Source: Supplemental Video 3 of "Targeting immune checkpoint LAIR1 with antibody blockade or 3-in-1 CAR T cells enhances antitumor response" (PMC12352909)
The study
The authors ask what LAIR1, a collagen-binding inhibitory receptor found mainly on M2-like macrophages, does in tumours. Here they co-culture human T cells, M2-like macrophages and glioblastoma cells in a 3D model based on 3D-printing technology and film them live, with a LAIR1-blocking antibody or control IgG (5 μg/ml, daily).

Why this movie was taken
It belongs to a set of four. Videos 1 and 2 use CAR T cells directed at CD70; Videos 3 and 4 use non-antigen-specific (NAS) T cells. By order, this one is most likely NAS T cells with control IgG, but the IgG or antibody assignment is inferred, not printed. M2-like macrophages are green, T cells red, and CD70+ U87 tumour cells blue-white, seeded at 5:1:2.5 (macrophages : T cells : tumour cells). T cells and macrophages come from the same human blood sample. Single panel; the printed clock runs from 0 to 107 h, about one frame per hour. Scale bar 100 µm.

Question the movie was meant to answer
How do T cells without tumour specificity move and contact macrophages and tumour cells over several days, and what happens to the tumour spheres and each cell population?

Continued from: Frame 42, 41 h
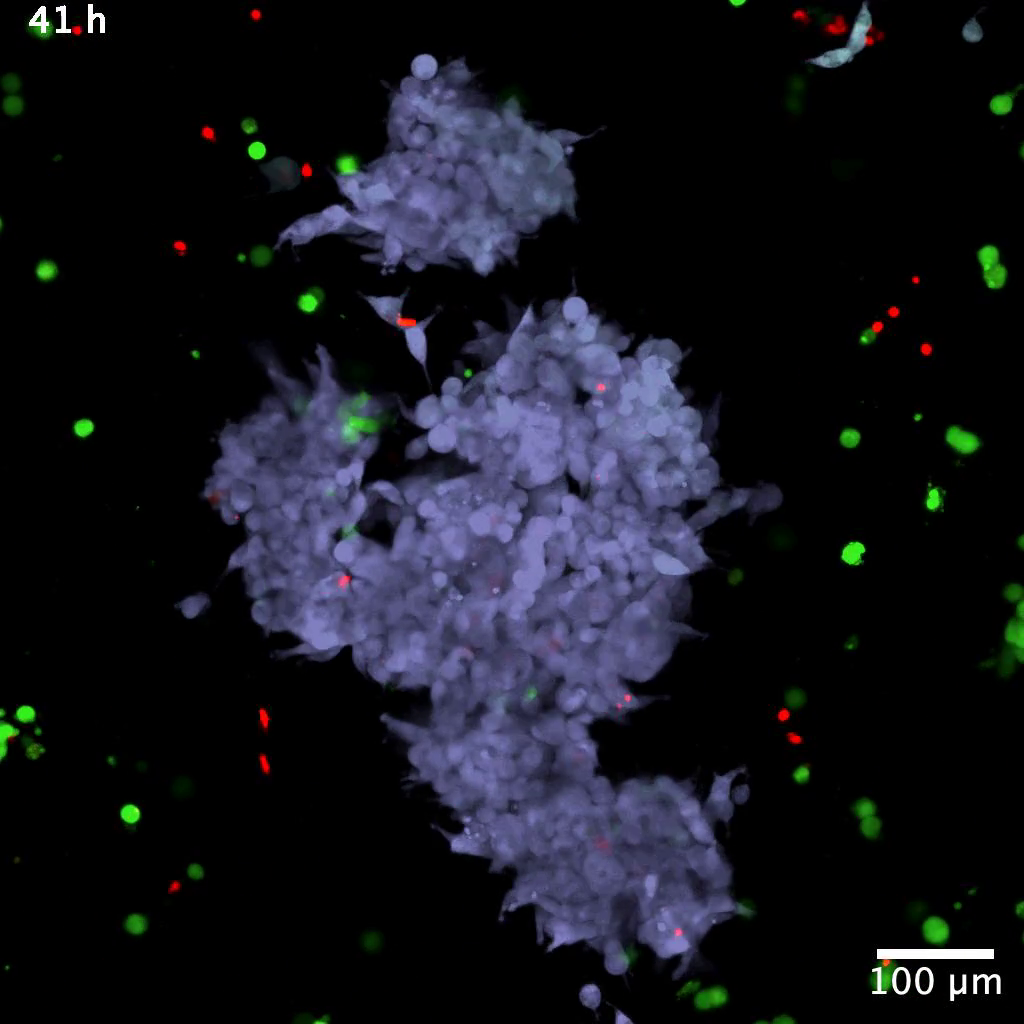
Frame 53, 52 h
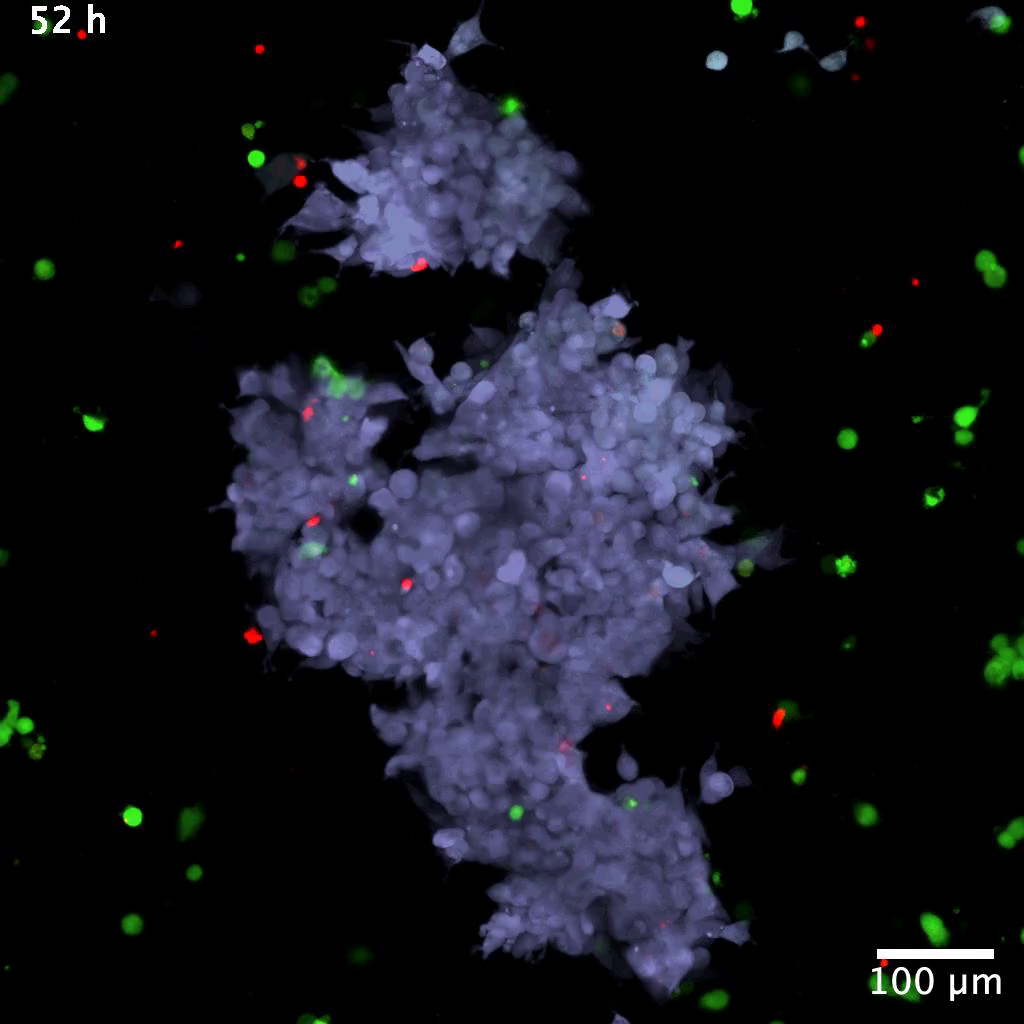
The tumour's shed cells remain mobile and partly reversible, and T-cell contact costs it little visible mass. The two U87 cells in the cleft are left by their T cell by 43 h. The inner one slides to the main mass by 46–48 h while a thin tether stretches to its partner, then moves back along it by 50–51 h. By 52 h the cleft is empty and a two-lobed body leans on the main mass, so rejoining is likely. The tailed cell is now broad and spread beside the mass, while a new cell separates at the lower notch.

One T cell seems to dwell in the main mass from 46 to 50 h beside compact U87 cells, and a small crack opens next to it from 48 h. One labelled cell still appears there after it leaves. Another U87 body about 40 µm away, irregular at 49 h, is fragmented at 50–51 h and gone at 52 h, probably a death. The T cell was close but not seen touching it then.

Longer pairing occurs at the side-lobe gap, where a T cell stays against or close to a macrophage from 42 h onward. Outside, the T-cell cluster re-forms, then nearly disperses by 52 h; three labelled U87 bodies remain nearby, so no killing is evident there. T-cell signal outside the tumour nearly halves between 41 and 52 h.

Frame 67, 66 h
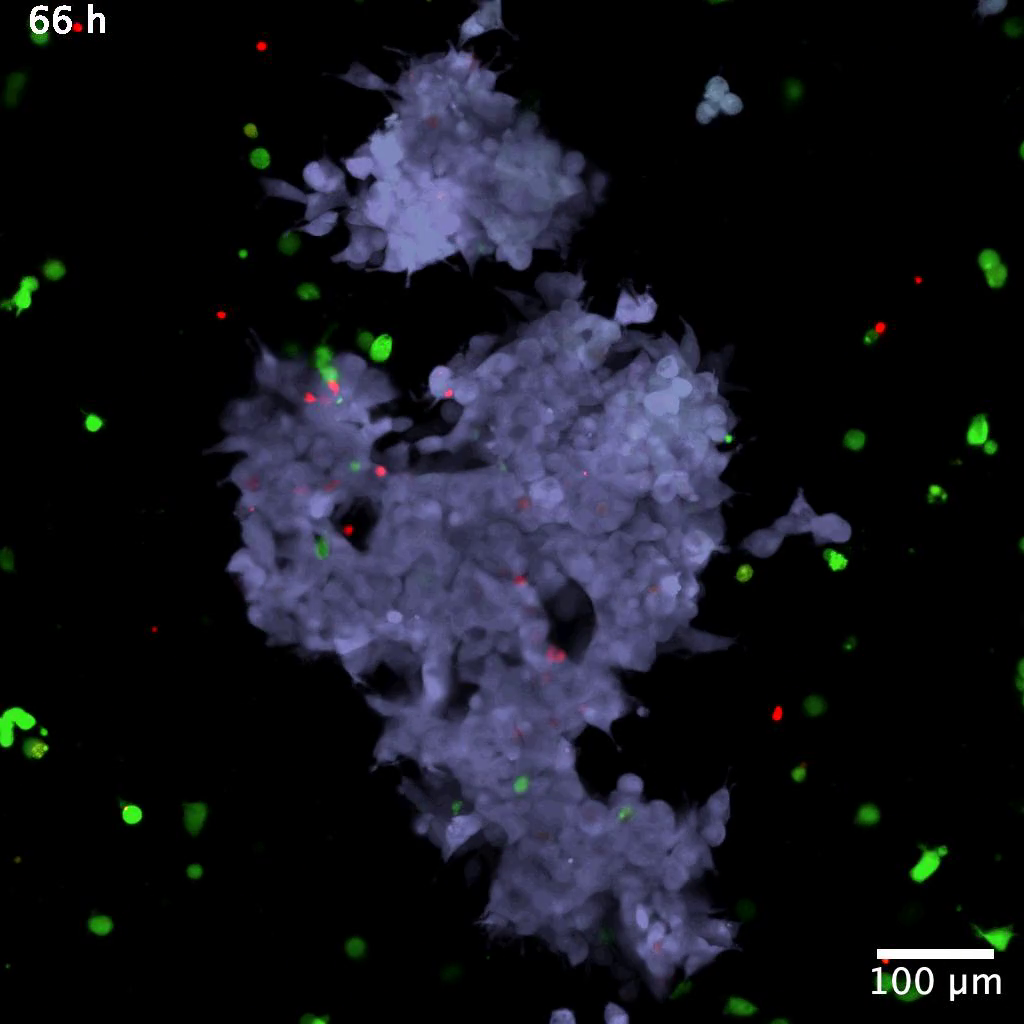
The tumour tears internally and partly repairs, which looks more like tension than killing. A hole opens in the main mass above the neck at 56–57 h, stays widest from about 60 to 64 h, then narrows by 66 h. Its rim cells stay smooth and labelled, so contractile U87 cells probably pulled apart and then moved back in. Faint T-cell signal lay near the site at 52 h, but obvious T cells gather at the rim only at 66 h.

One U87 body at the side lobe's lower outer edge turns rough at 56–58 h and is gone by 59 h, probably a death. A T cell passed within the nearby tissue at 54–55 h, without seen contact.

A T cell stays on a rounded U87 cell at the side-lobe cleft from 57 h without loss of label. A spindle U87 cell outside the tumour sharpens from a faint shape by 59 h, beside a rounded partner that is lost by 64 h. The spindle reaches a stationary T cell at 65 h and is gone at 66 h without visible fragments, so departure or a move in depth is at least as likely as killing. A short chain leaves the flank, while the separated cell beside the lower lobe rejoins it and the distant U87 cells clump.

The T cell–macrophage pair at the side-lobe gap separates by 59 h, so even this long contact was reversible. T-cell signal outside the tumour more than halves.

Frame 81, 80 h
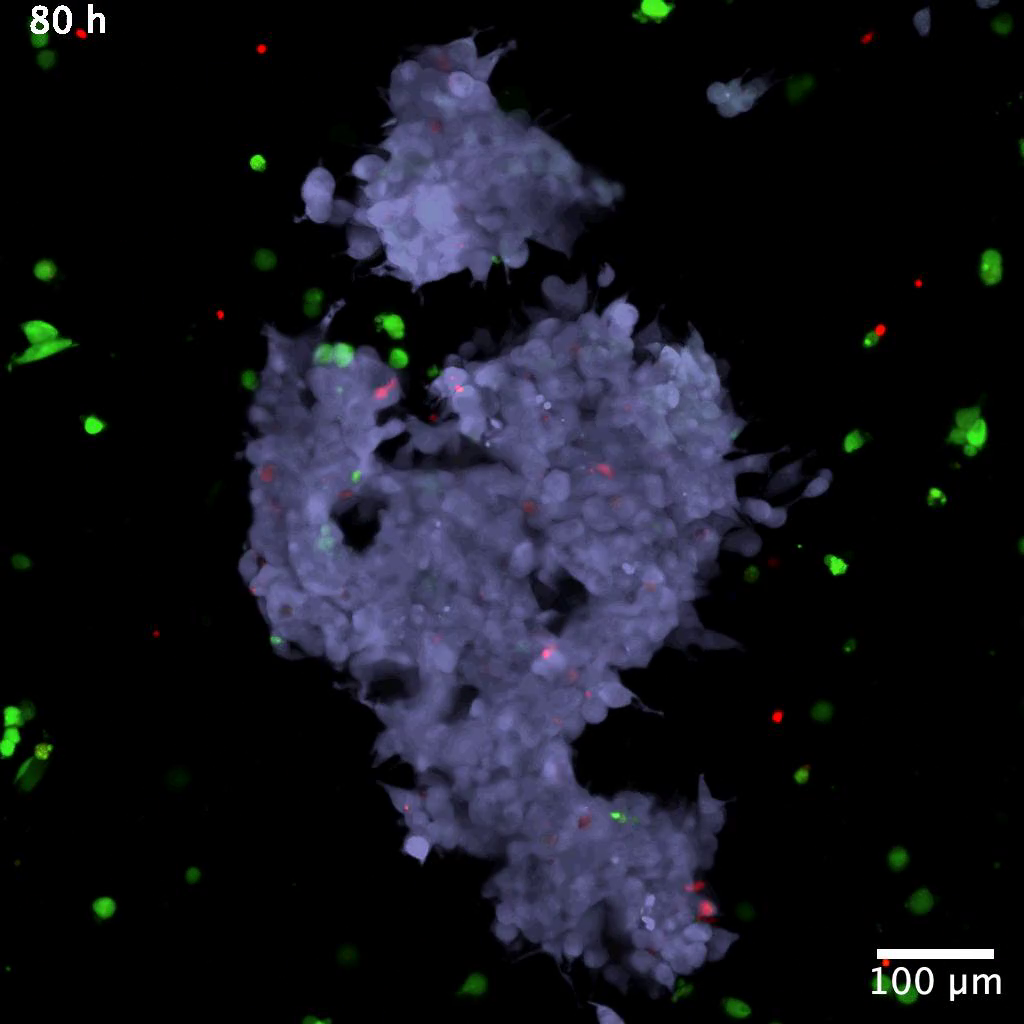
The tumour keeps repairing while T-cell traffic persists. U87 cells narrow the hole above the neck from about 75 h, leaving a small gap at 80 h, although T cells still visit its edge, which favours tissue tension over killing. The shed flank chain stays mobile and now lies among spindle cells reaching out to it; the distant U87 clump extends a process.

One T cell appears to linger and reshape in the main mass from 73 h without tumour loss nearby, and T-cell signal gathers at the lower lobe's flank at 80 h. The U87 cell held by a T cell since 57 h now looks rough, so injury is possible, though label remains. Outside, several compact T cells have not moved for 14 h, one beside a macrophage, so they are probably arrested or dead.

Some peripheral macrophages spread and elongate, probably gripping matrix. Two at the side lobe become paler as they overlap it, perhaps slipping beneath U87 cells.

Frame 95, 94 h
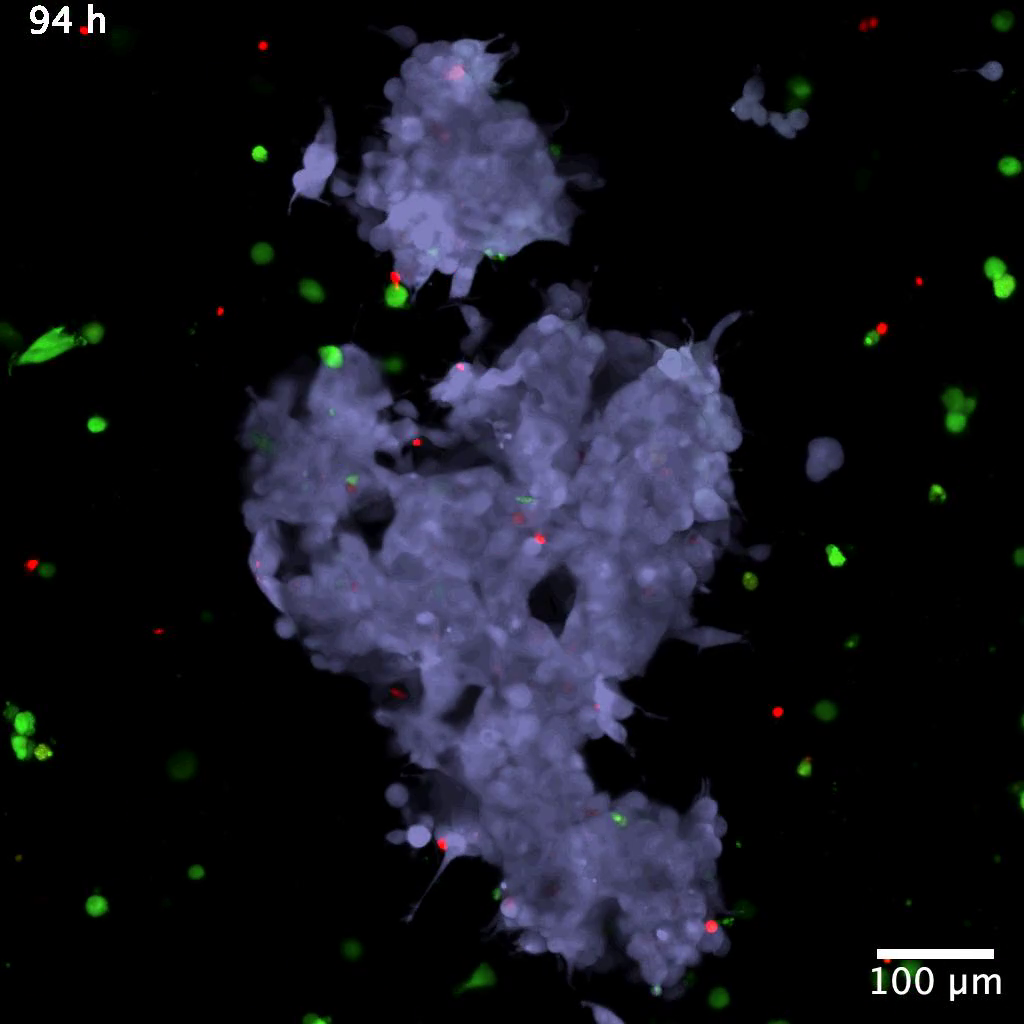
The tumour is tearing again, and one edge cell dies in T-cell contact. By about 85 h U87 cells have widened the hole above the neck, by 87 h the top of the main mass splits, and another gap opens along the side lobe's outer edge from 84–85 h. These rims stay smooth and labelled, favouring tissue tension.

The exception is beside the neck. A T cell sits against a thin U87 cell bridging the rim of a small gap from 86 to 89 h; at 90 h that cell has broken into round bodies and specks, at 91 h a T cell lies among them, and by 92 h debris and T cell are gone. This order and hours-long contact fit T-cell killing, probably alloreactive because no CD70 receptor is present. A cell already failing, or torn as the gap stretched, could look similar.

The small island draws in one corner while its satellite cells stretch into a spindle. The flank chain is reduced to one cell, which detaches and rounds up by 94 h.

T cells still patrol the island's edge, one touching a macrophage at 94 h. That macrophage had probably crossed from the side lobe by 82 h, then stayed, suggesting adhesion. The T-cell signal at the side-lobe cleft persists, but the U87 tissue beneath looks smoother, weakening my injury reading. The side-lobe macrophages brighten again by 82 h, so they had not clearly slipped underneath. Several outlying T cells remain fixed, strengthening arrest or death.

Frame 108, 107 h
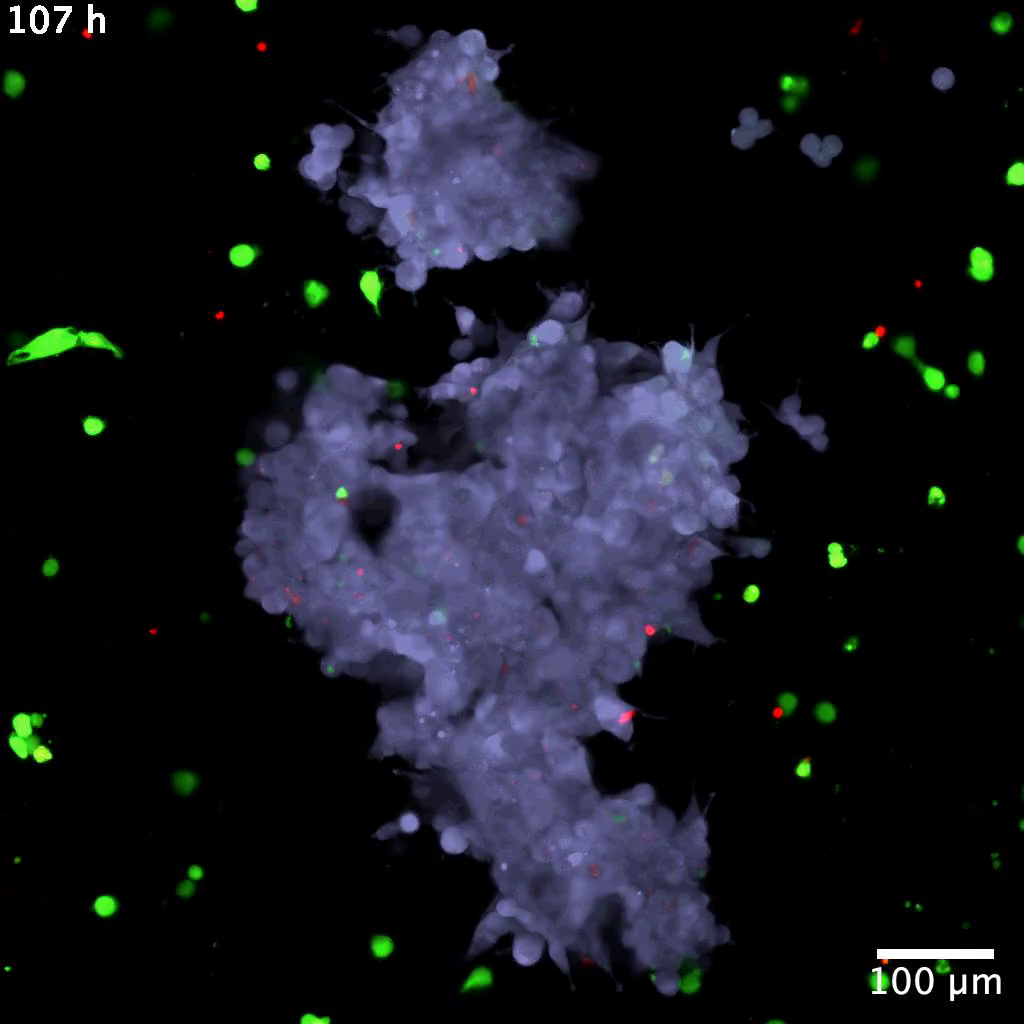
The tumour ends the film intact, its tears again repaired while T cells still visit. U87 cells shrink the hole above the neck until it is almost closed by 103 h, and they also close the top split and outer side-lobe gap. This again favours reversible tension over progressive killing, although the older side-lobe hole persists.

One U87 body bulges out rough from the side lobe's outer edge at 99 h, fragments at 100–101 h and is gone by 103 h, probably a death. Small T-cell signal lay on the neighbouring edge cells from 94 h, so alloreactive killing is possible, but local and unproven. A few bright specks near the neck from 99 h may be further debris.

Outlying U87 cells remain viable: the rounded flank cell becomes several joined bodies after 100 h, probably by division, and the distant clump splits into two.

The macrophage at the island's edge loses its T cell by 95 h, spreads, then leaves and becomes teardrop-shaped, so its adhesion was temporary. Macrophages throughout the field look brighter at 107 h, in that one frame only, probably an imaging change rather than activation. Several outlying T cells never move, while a few elongated ones cross the main mass around 97 h and others still visit without accumulating.

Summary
T cells crawl and sample surfaces, but sustained killing normally requires a triggered receptor. These T cells lack a CD70 receptor, and their behaviour mostly fits scanning without a strong stop signal. They became motile by 6 h, formed strings and clusters outside the tumour by 15 h, and kept visiting it without accumulating: about five to seven were detected over the tumour throughout. In both CAR T videos the same count rises several-fold. Most contacts with macrophages and U87 cells were reversible, though some lasted hours.

The tumour never clearly shrank; its apparent contraction by 13 h vanished when focus returned at 16 h. U87 cells then spread, enlarging the projected area by about 11% by 24 h and 17% by 80 h compared with 16 h. The mass separated into lobes from about 28 h and shed single cells by 36 h, some of which rejoined. A hole above the neck opened from 56–57 h, partly closed by 80 h, widened again by about 85 h and largely closed by 107 h; the side-lobe hole persisted. Both tumour masses survived.

Macrophages began mostly round. Some spread from 34 h, and a few were strongly elongated by 107 h. T-cell signal outside the tumour halved in the one-hour step at 16 h, then faded to about a twentieth of its early level by 66 h.

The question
The movie answers the question partly. T cells without tumour specificity move, visit and leave; a few stay for many hours, but contact does not progressively destroy either tumour mass (0, 31, 66 and 107 h). Contacts with macrophages also break, including the side-lobe pairing seen from 42 to 59 h. Scattered U87 deaths are probable (26–31, 49–52, 56–59, 90–92 and 99–103 h). The best candidate for T-cell killing is beside the neck, where a T cell held an edge cell from 86 to 89 h before it fragmented; causation is unproven. Macrophages persist and some spread, while visible T cells decline. Depth changes, drift and the jump at 16 h prevent reliable counts or proof of infiltration. The inferred control IgG condition alone cannot show what LAIR1 does; that needs Video 4 and the CAR T-cell movies.

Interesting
1. T cells become scarce outside the tumour by 66 h. Those left are smaller, and about five keep the same positions to 107 h. This could mean death, arrest or poor survival signals. The decline in visible signal is clear, but its cause is uncertain because handling at 16 h, label loss or departure from the imaged depth could contribute. Add a death dye and a stable nuclear label, and compare cultures with and without macrophages or added IL-2.

2. Some macrophages contain or overlap T-cell signal, as at 31 h, and one small round body near the flank shows mixed signal from about 52 to 106 h. They may be engulfing dying T cells or taking up fragments. Confidence is low because stacked cells can overlap and a dead cell can autofluoresce. Test this with optical sections, a pH-sensitive T-cell dye and phagocytosis inhibitors.

3. Tumour holes reopen and close with mostly smooth, labelled rims. U87 contractility and adhesion may repeatedly remodel the mass. I am fairly confident of the cycles, but less sure of tension as their cause, since one gap's edge cell died in T-cell contact at 90 h. Use low-dose myosin inhibition, laser ablation, death dyes and tumour-only controls.

